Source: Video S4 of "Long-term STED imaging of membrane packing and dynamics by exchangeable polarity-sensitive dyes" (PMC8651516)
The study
The authors test NR4A, a Nile red-based membrane dye that binds membranes transiently and is much brighter in membranes than in water, for super-resolution STED microscopy of model membranes and living cells.

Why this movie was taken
As a real-time test of 3D-STED on a changing membrane. CHO cells on glass in buffer with NR4A (500 nM in the matching figure) were filmed at room temperature; 20 mM DTT and 0.7% paraformaldehyde, a treatment used to induce giant plasma membrane vesicles, were added during acquisition. Single greyscale panel: brightness is NR4A fluorescence, not a packing map. The view is an xz section (a vertical slice: width horizontal, height vertical). The file opens with a title card. A clock is printed, probably min:s, reading 19:45 at the end; frame interval and exact time of addition are not stated. Scale bar probably 5 µm, as in the matching figure.

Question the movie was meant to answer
How do the cell's outer and inner membranes, and the distribution of the dye, change over time during treatment, if at all?

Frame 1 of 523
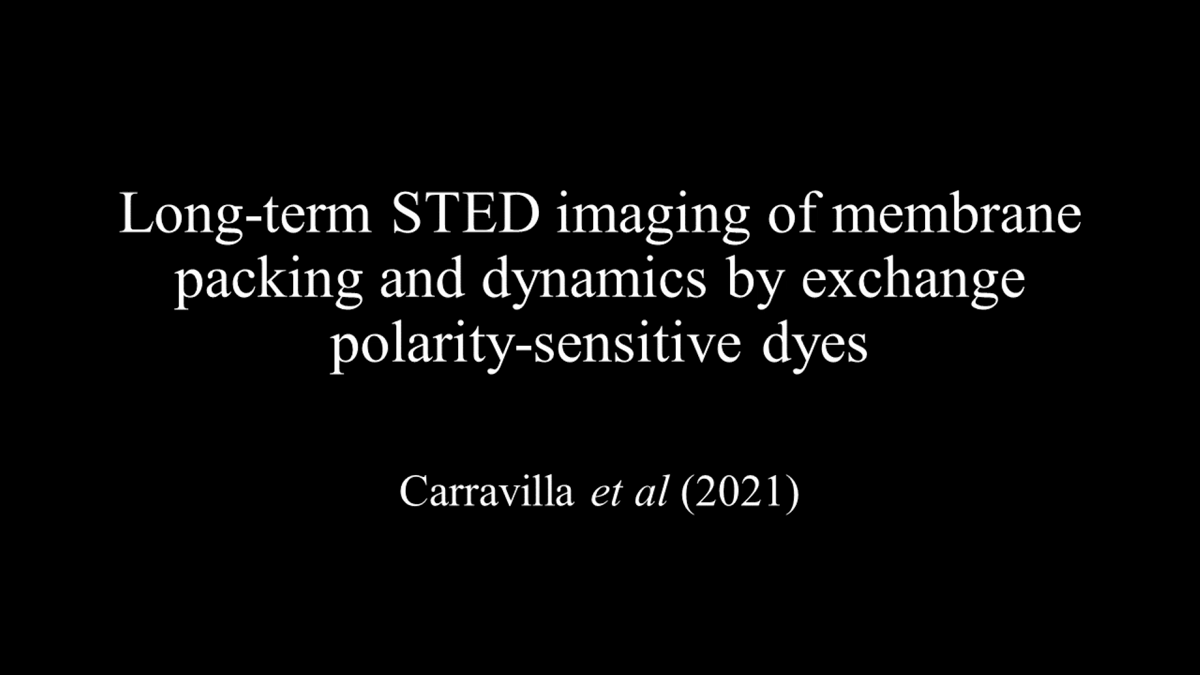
The system is a living CHO cell attached to glass, to be seen in vertical section: a basal plasma membrane against the substrate, a free dorsal membrane above it, and between them the nuclear envelope, ER and vesicles. In healthy cells, the actin cortex and its linker proteins hold the plasma membrane close to the cytoskeleton, while endocytosis and secretion keep exchanging lipid between surface and interior.

NR4A enters and leaves membranes continually from a reservoir in the buffer and shines mainly while in lipid, so bleached molecules can be replaced. Its brightness reports how much dye is in membrane, along with its local environment, but here gives no separate reading of lipid packing. In related work, its charged anchor slows flipping across the bilayer, so the outer surface should probably label first, and the interior only through endocytosis or a leaky membrane.

DTT reduces disulfides, and paraformaldehyde crosslinks amines; in other cells, the pair loosens the membrane from its cortex, and pressure inflates blebs that can become vesicles. The movie can test whether the surface detaches, and whether dye reaches inner membranes.

This frame is only the title card, so the cell's starting state cannot yet be judged.

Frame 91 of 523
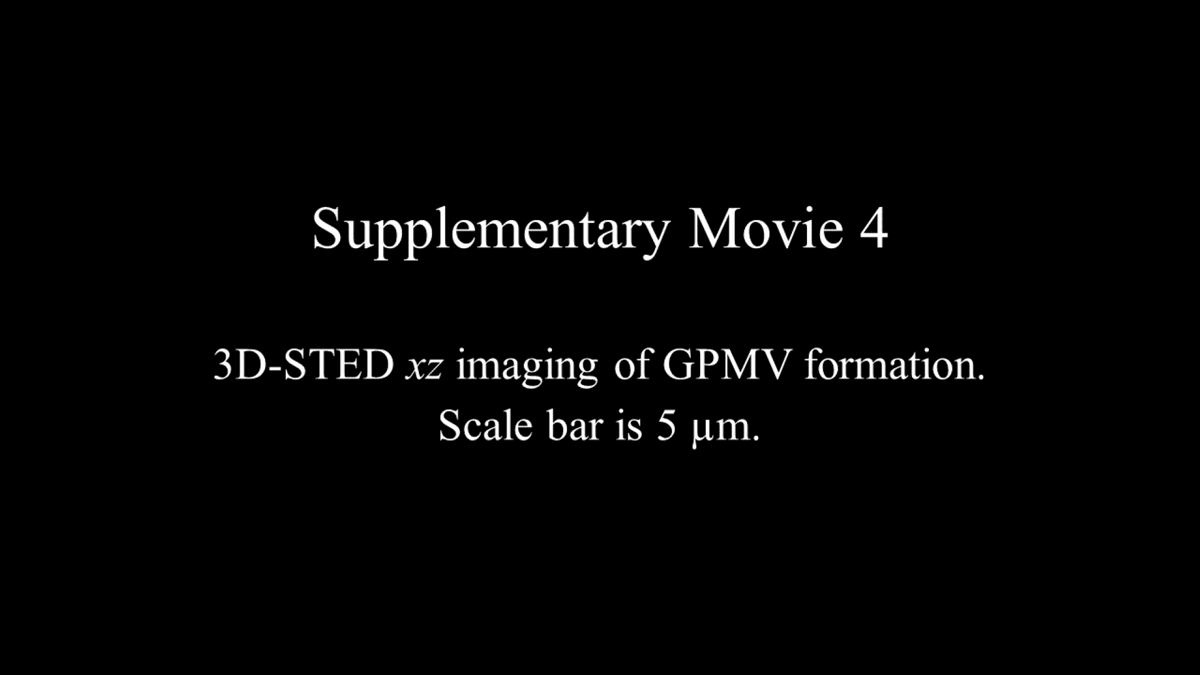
The cell is still unseen: this second title card gives no evidence about its membranes, and the starting state remains open. The card does name the process the authors say they filmed, giant plasma membrane vesicle (GPMV) formation in vertical section, and it confirms the 5 µm scale bar.

That label is a claim to test. A forming GPMV should lift off the cell as a smooth, rounded, thin-walled bleb, its lumen dark to NR4A because it carries cytosol but few organelles; in other cells such blebs reach several micrometres, so the scale bar would make them easy to recognise. If the plasma membrane instead stays in place while inner membranes brighten, the better reading would be that dye has gained entry, through endocytosis or a membrane made leaky by the treatment, rather than that vesicles have formed.

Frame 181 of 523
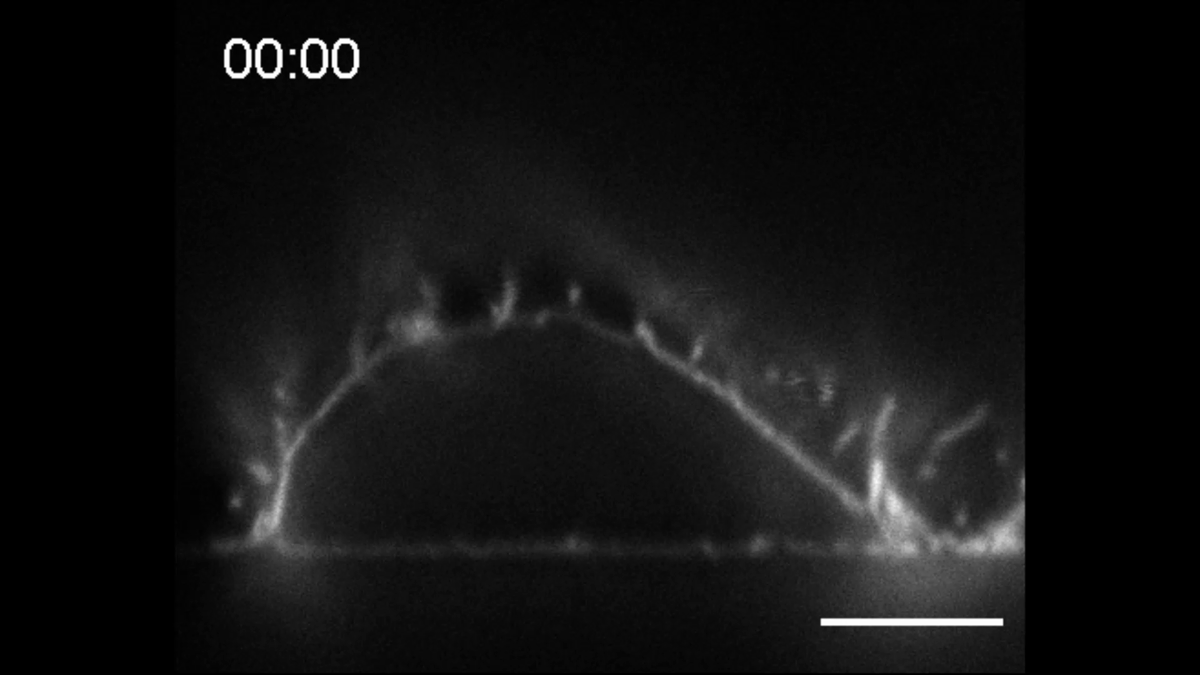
The CHO cell begins with NR4A confined to its surface. A continuous plasma membrane arches about 6 µm above the glass and meets a flat basal membrane, while the interior is almost dark, with no nuclear envelope or ER outlined. This supports slow flipping of the dye and little internalisation so far, so any later internal brightening should be easy to detect.

The dorsal membrane carries thin projections, up to about 3 µm long near the border with a neighbouring cell. They are probably actin-supported microvilli, filopodia or retraction fibres; those that look detached likely cross this slice obliquely. No smooth bleb is present, as expected if cortex and membrane are still coupled, though whether DTT and paraformaldehyde have been added is unknown. The cell margins are brightest, probably because folded membrane piles up there. The basal membrane is dimmer and patchy, perhaps because the narrow cleft against the glass slows dye replenishment, although optics could contribute.

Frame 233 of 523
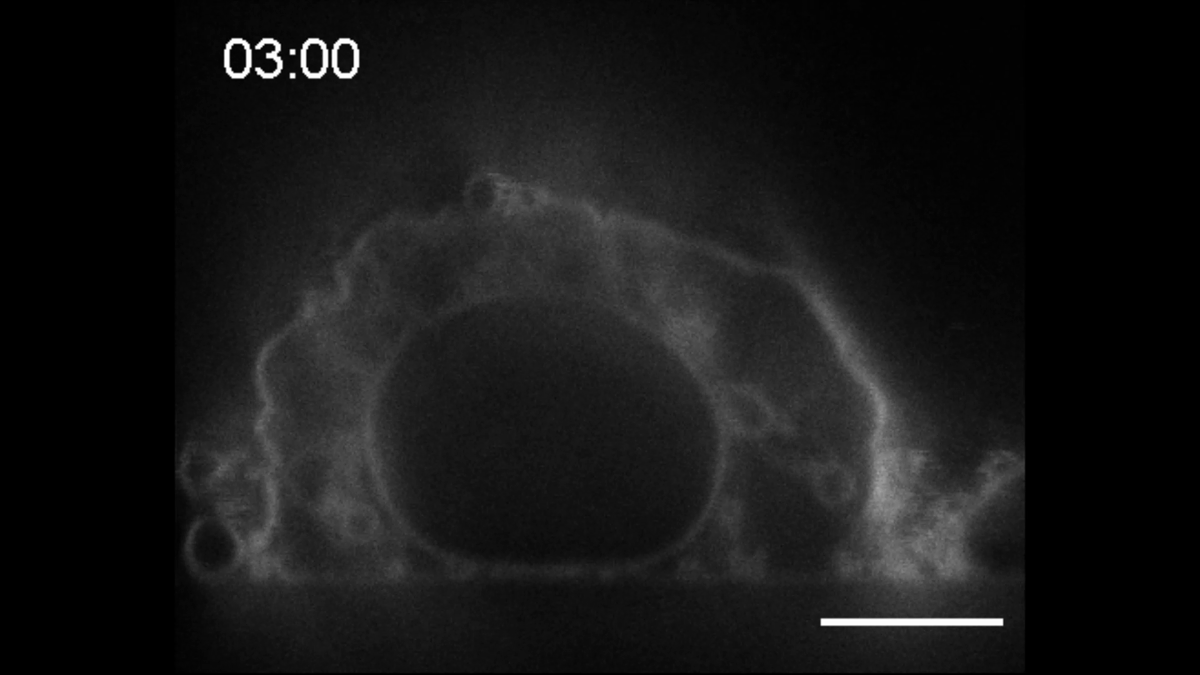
The CHO cell swells and lets NR4A into its interior, probably because the treatment has breached the plasma membrane barrier. At 00:45 the NR4A signal halves across the dorsal surface in one step, fitting dye dilution as reagents are added. The upright projections then sway fast enough to streak and are largely gone by 01:15, probably as their actin cores lose stiffness or attachment, leaving a wavy dorsal membrane. By 01:30 a faint nuclear envelope appears. Cytoplasmic membranes, probably ER, and micrometre-sized ring-shaped compartments then brighten, while the membrane-poor nucleoplasm stays dark. In an NR4A-labelled cell filmed for an hour in this study, apparently untreated, scattered puncta accumulate but no continuous nuclear envelope is outlined. Labelling within two minutes therefore favours leakage or faster flipping over endocytosis.

Cell height rises from about 6 to 10 µm, starting as the signal drops, and the nucleus nearly doubles from a flat 4 µm or so to 7.7 µm tall with little change in width. Ions and water probably enter while large proteins remain trapped, driving osmotic swelling; collapsed projections may supply surface membrane. Rounding up could contribute in this single slice.

A dark-lumened bleb at the outer margin reaches about 1.5 µm, consistent with early vesicle formation. Blebbing and dye entry therefore coincide, rather than being the alternatives I set out earlier.

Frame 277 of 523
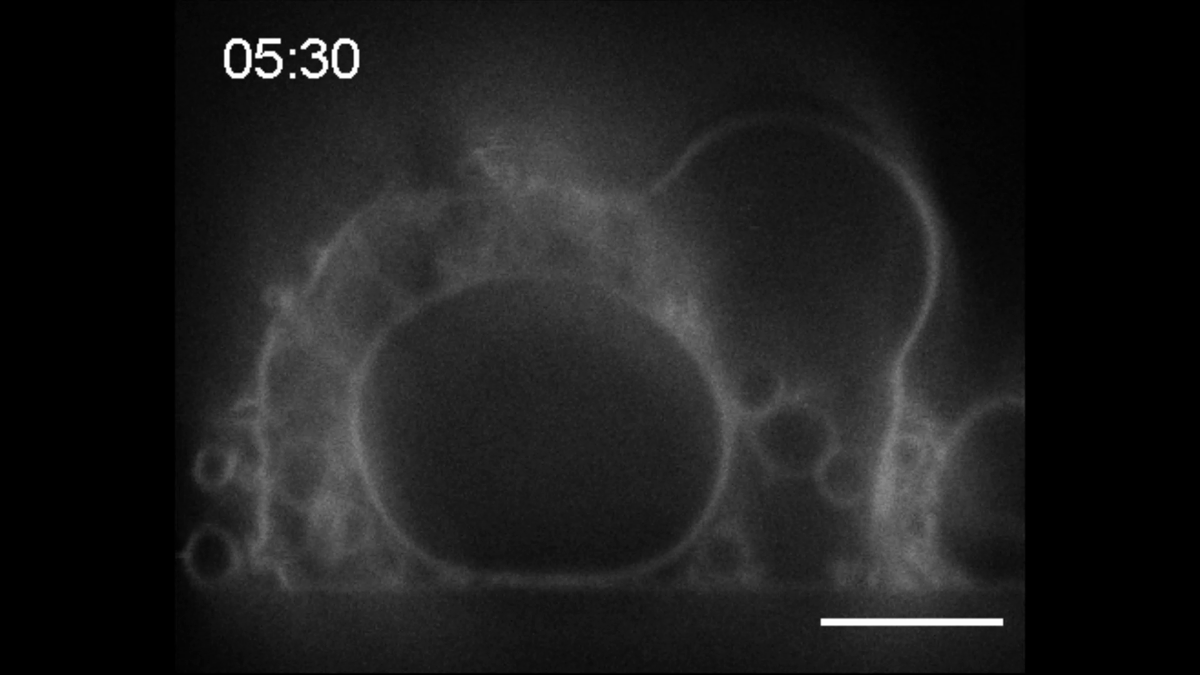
The CHO cell inflates a giant bleb where its plasma membrane has probably come away from the actin cortex. The angular shoulder beside the neighbouring cell rounds by 03:45, gains a waist by 04:15, and by 05:30 is about 7-8 µm wide, reaching some 13 µm above the glass. Its thin, smooth wall and dark lumen fit cytosol pushed in while ER and organelles stay behind, probably held by the cytoskeleton. It remains broadly open to the cell, so this bleb has not been released. Ordinary blebs expand for 10-30 s and retract within a minute or two as actin reassembles (PMC4632591); this one is still growing after about two minutes, suggesting failed cortical repair.

The small blebs do not share this growth. At the outer margin the upper one shrinks from about 1.2 to 0.8 µm, perhaps emptying into the larger, less curved bleb through the cytoplasm. Other small rings crowd the cleft between the cells; whether they are attached blebs or freed vesicles cannot be told in one slice.

Swelling continues elsewhere: the nucleus enlarges slightly in both directions, the opposite surface loses its ripples, and the neighbour bulges too. Irregular membranes beside the nucleus round into vacuoles up to about 2.1 µm, perhaps swollen ER or endosomes. The nuclear envelope now rivals much of the plasma membrane in brightness, further supporting dye entry.

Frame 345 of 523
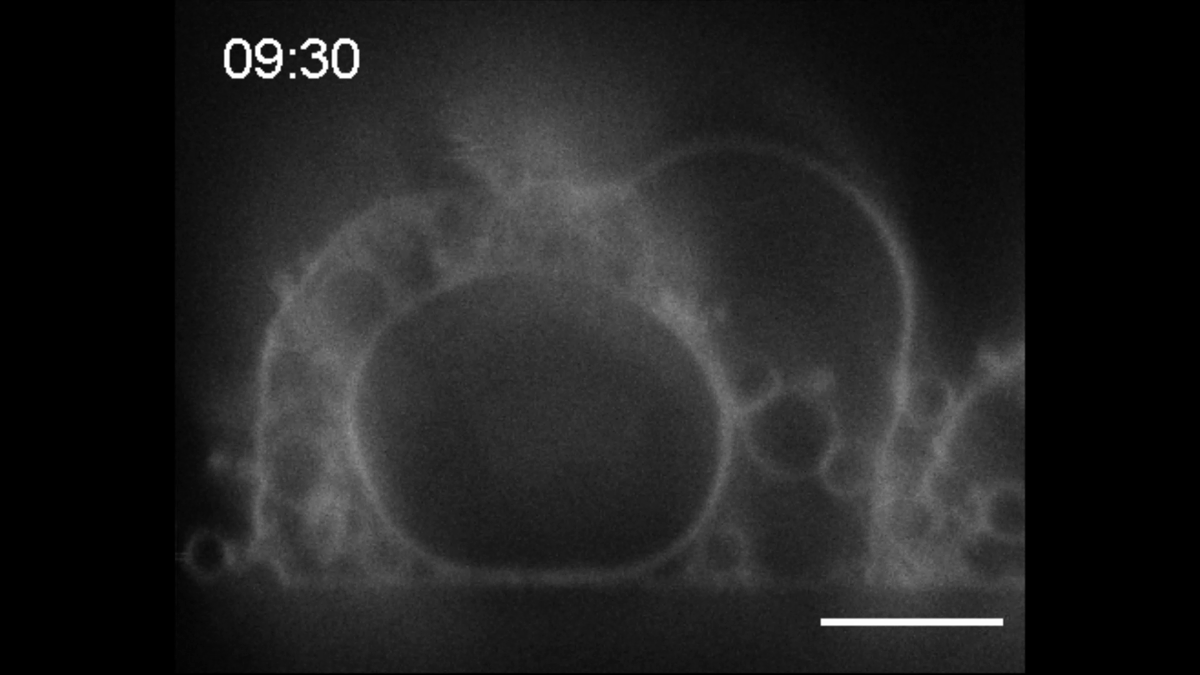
The CHO cell's giant bleb stops growing and begins to deflate. It peaks between 06:30 and 06:45, slightly over 13 µm above the glass, then loses more than 1 µm in height by 09:30, with its outer wall drawing inward fastest after 08:00. Its waist straightens, so it is moving away from pinching off as a GPMV.

Pressure has probably fallen as the membrane leaks larger solutes, though bleb contents could be flowing back, or the bleb shifting out of this slice. The small blebs at the outer margin also shrink: the upper one loses its lumen by about 08:00 and is left as a bright spot, and the lower one falls from about 1.4 to 1.1 µm. Shrinkage on both sides of the cell makes a slice shift alone less likely. Active actin-driven retraction is also less likely, since the giant bleb's wall stays thin and smooth. The nucleus holds its size and the vacuole beside it widens slightly, from about 2.1 to 2.3 µm, so the cell is not collapsing; mild crosslinking may be stiffening its interior.

NR4A signal rises weakly in the nucleoplasm and bleb lumen, perhaps dye on intracellular proteins, though haze may contribute. The neighbour's surface roughens and compartments appear beneath it.

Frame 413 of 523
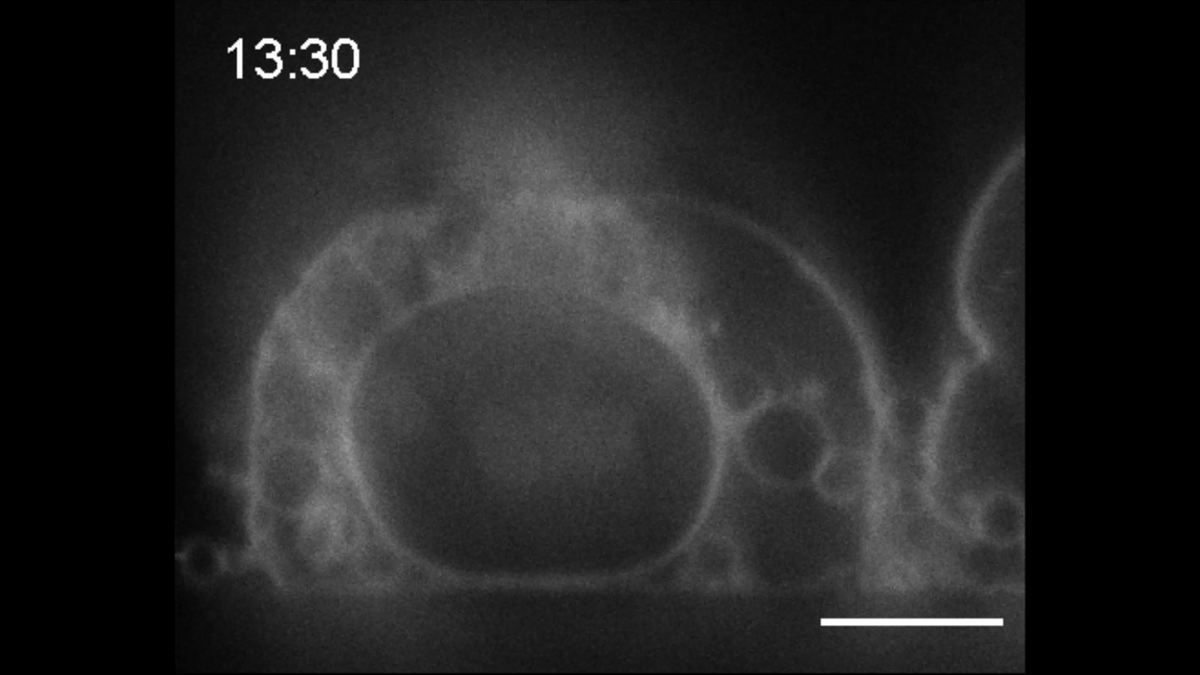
The first CHO cell keeps losing its bleb while its neighbour inflates one, so swelling and deflation are not synchronised between cells. The first bleb sinks from about 12 to 11 µm above the glass between 09:30 and 10:45, then more slowly, and by 13:30 its waist is gone and its wall has merged into the dorsal contour at about 10.7 µm, so this bleb is not released here. The nucleus loses only about 0.2 µm in height and none in width, and the adjacent vacuole holds at about 2.4 µm. A general loss of water would be expected to shrink these too, so the loss is probably confined mainly to the blebs, by leakage or by flow back into the cell body.

The neighbour's bleb enters view by 10:45 and reaches roughly 12 µm above the glass by 13:30. Its smooth wall meets the cell body at a sharp notch, possibly where cortex still holds the membrane, but the neck is not visible whole.

Inside the nucleus, NR4A signal resolves steadily into a central patch about 4-5 µm across and a fainter one near the envelope, clear by 12:00. These are probably nucleoli, whose dense protein and RNA could bind dye. Their distinct outlines argue against haze alone.

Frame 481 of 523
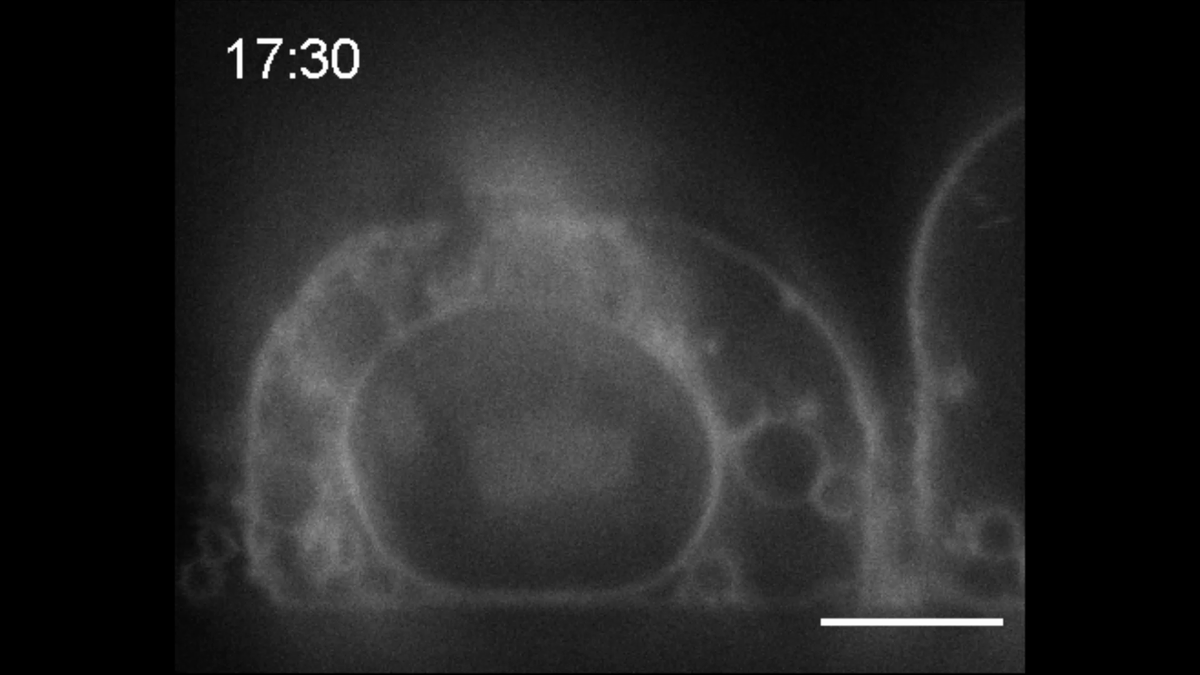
The neighbouring CHO cell keeps inflating, and its bleb opens into the cell body rather than pinching off. The notch stays sharp until about 14:45, then unfolds rapidly; by 16:45 the side wall is nearly straight, having moved outward almost 2 µm at the former notch. A small membrane cluster remains just inside, perhaps leftover folds or a remnant of the cortical attachment I proposed. Where it leaves view, the bleb wall rises from about 12 to 13.5 µm above the glass, so pressure probably still exceeds what the neck can resist. No GPMV release is visible.

The first cell has nearly stabilised. Relative to the glass, its height stays near 10.5 µm and its nucleus barely changes, suggesting that osmotic forces have balanced or crosslinking has stiffened it. A small thickening persists on its old bleb wall, possibly slack membrane folding after deflation.

Nucleolus-like patches stand out more clearly from the nucleoplasm, supporting NR4A binding there rather than haze.

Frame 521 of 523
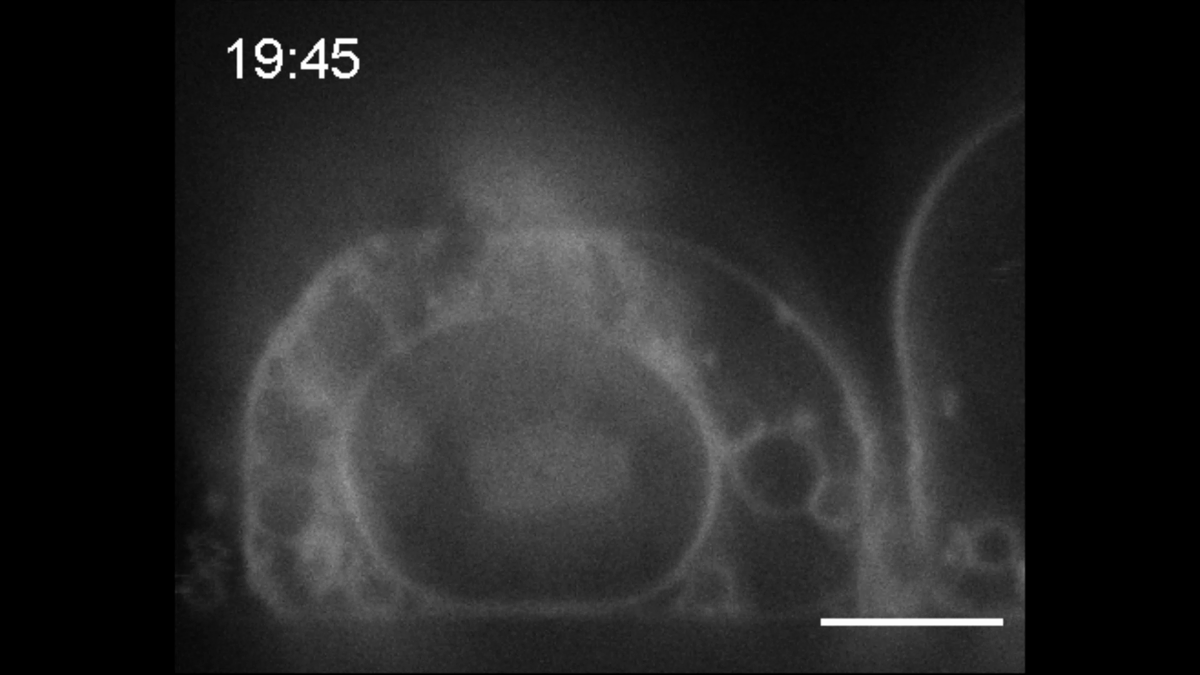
The neighbouring CHO cell is still inflating, but much more slowly. Its side wall moves outward only about 0.4 µm, against almost 2 µm when the notch unfolded, and where it leaves view it rises to about 14 µm above the glass. Pressure is probably nearing balance with membrane tension or leakage. The membrane cluster left at the tip of the former notch now separates from the wall by a clear gap, while it dwindles and sinks a few tenths of a micrometre. It is probably folded notch membrane shed into the cell, or membrane still held by a cortical remnant, and it no longer visibly tethers the wall; a link outside this slice cannot be excluded. Brief streaks inside the bleb are probably small particles moving during the scan, which would fit a fluid lumen.

The first cell's height, nucleus and vacuoles barely change relative to the glass, consistent with osmotic balance or a crosslinked interior. The small vesicles at its outer margin, by contrast, shift and blur, suggesting loose tethering.

By 19:45 NR4A has gone from surface-only labelling to internal membranes and nucleolus-like patches. Both cells made GPMV-like blebs, but neither giant bleb is seen to detach in this slice.

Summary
A CHO cell's shape depends on its cortex holding the plasma membrane against internal pressure, and on that membrane limiting what enters. At 00:00 NR4A labels only the surface and its thin projections. At 00:45 the signal halves, probably as reagents are added; the projections sway and are largely gone by 01:15. A faint nuclear envelope appears by 01:30; ER-like membranes and ring-shaped compartments then brighten, probably because the treatment lets dye across the plasma membrane. The cell swells from about 6 to 10 µm tall, probably by osmotic water entry. From 03:45 the membrane balloons beside the neighbouring cell, probably where the cortex has let go, forming a smooth, organelle-poor bleb that peaks slightly over 13 µm above the glass near 06:30. It then sinks, fastest after 08:00, and merges into the dorsal contour by 13:30, perhaps as pressure leaks away; small blebs at the opposite margin shrink as well. The neighbour's bleb is in view by 10:45, loses its notch after 14:45 and slows by 19:45. Nucleolus-like patches are clear by 12:00. Neither giant bleb is seen to detach.

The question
Partly answered. The change itself is clear: surface-only labelling (frame 181) gives way to a labelled nuclear envelope and internal membranes (frames 233 and 277), then to nucleolus-like patches (frames 413 and 521). The outer membrane swells and blebs (frame 277), the first bleb deflates (frames 345 and 413), and the neighbour's enlarges (frames 413 to 521). The cause is less certain. The step in signal suggests addition at about 00:30-00:45, but it is not marked. In the study's NR4A internalisation movie, apparently of untreated cells, an hour gives scattered puncta without an outlined nuclear envelope, so slow uptake alone is unlikely; leakage and faster flipping cannot be separated. STED light may contribute: in the study's movie of live Ptk2 cells under strong STED, the NR4A-labelled edge forms small rings and waving projections after several minutes, without this treatment. Brightness cannot report packing here, and one slice could miss a bleb pinching off elsewhere.

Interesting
1. Neighbouring cells bleb out of phase: one bleb deflates while the other's is still growing, although the second may have begun outside the view. Cortex strength or leak timing may differ between cells. The asynchrony is fairly certain, its cause is not. Image many cells in 3D with an actin marker and a cell-impermeant dye.

2. The largest vacuole beside the nucleus widens from about 2.1 to 2.4 µm and then holds while the adjacent bleb collapses. Such vacuoles may be sealed osmotic compartments, or fixed in shape by crosslinking. Their persistence is clear, their identity unknown. Use ER and endosome markers, omit paraformaldehyde, and apply osmotic shocks.

3. NR4A gathers in nuclear patches, one about 4-5 µm across. Dye may bind protein- and RNA-rich nucleoli once the cell is permeable, which could confuse NR4A as a membrane-only reporter. I am confident of the patches, moderately so of nucleoli. Co-image fibrillarin or nucleophosmin, digest RNA in permeabilised cells, and compare emission spectra with membranes.

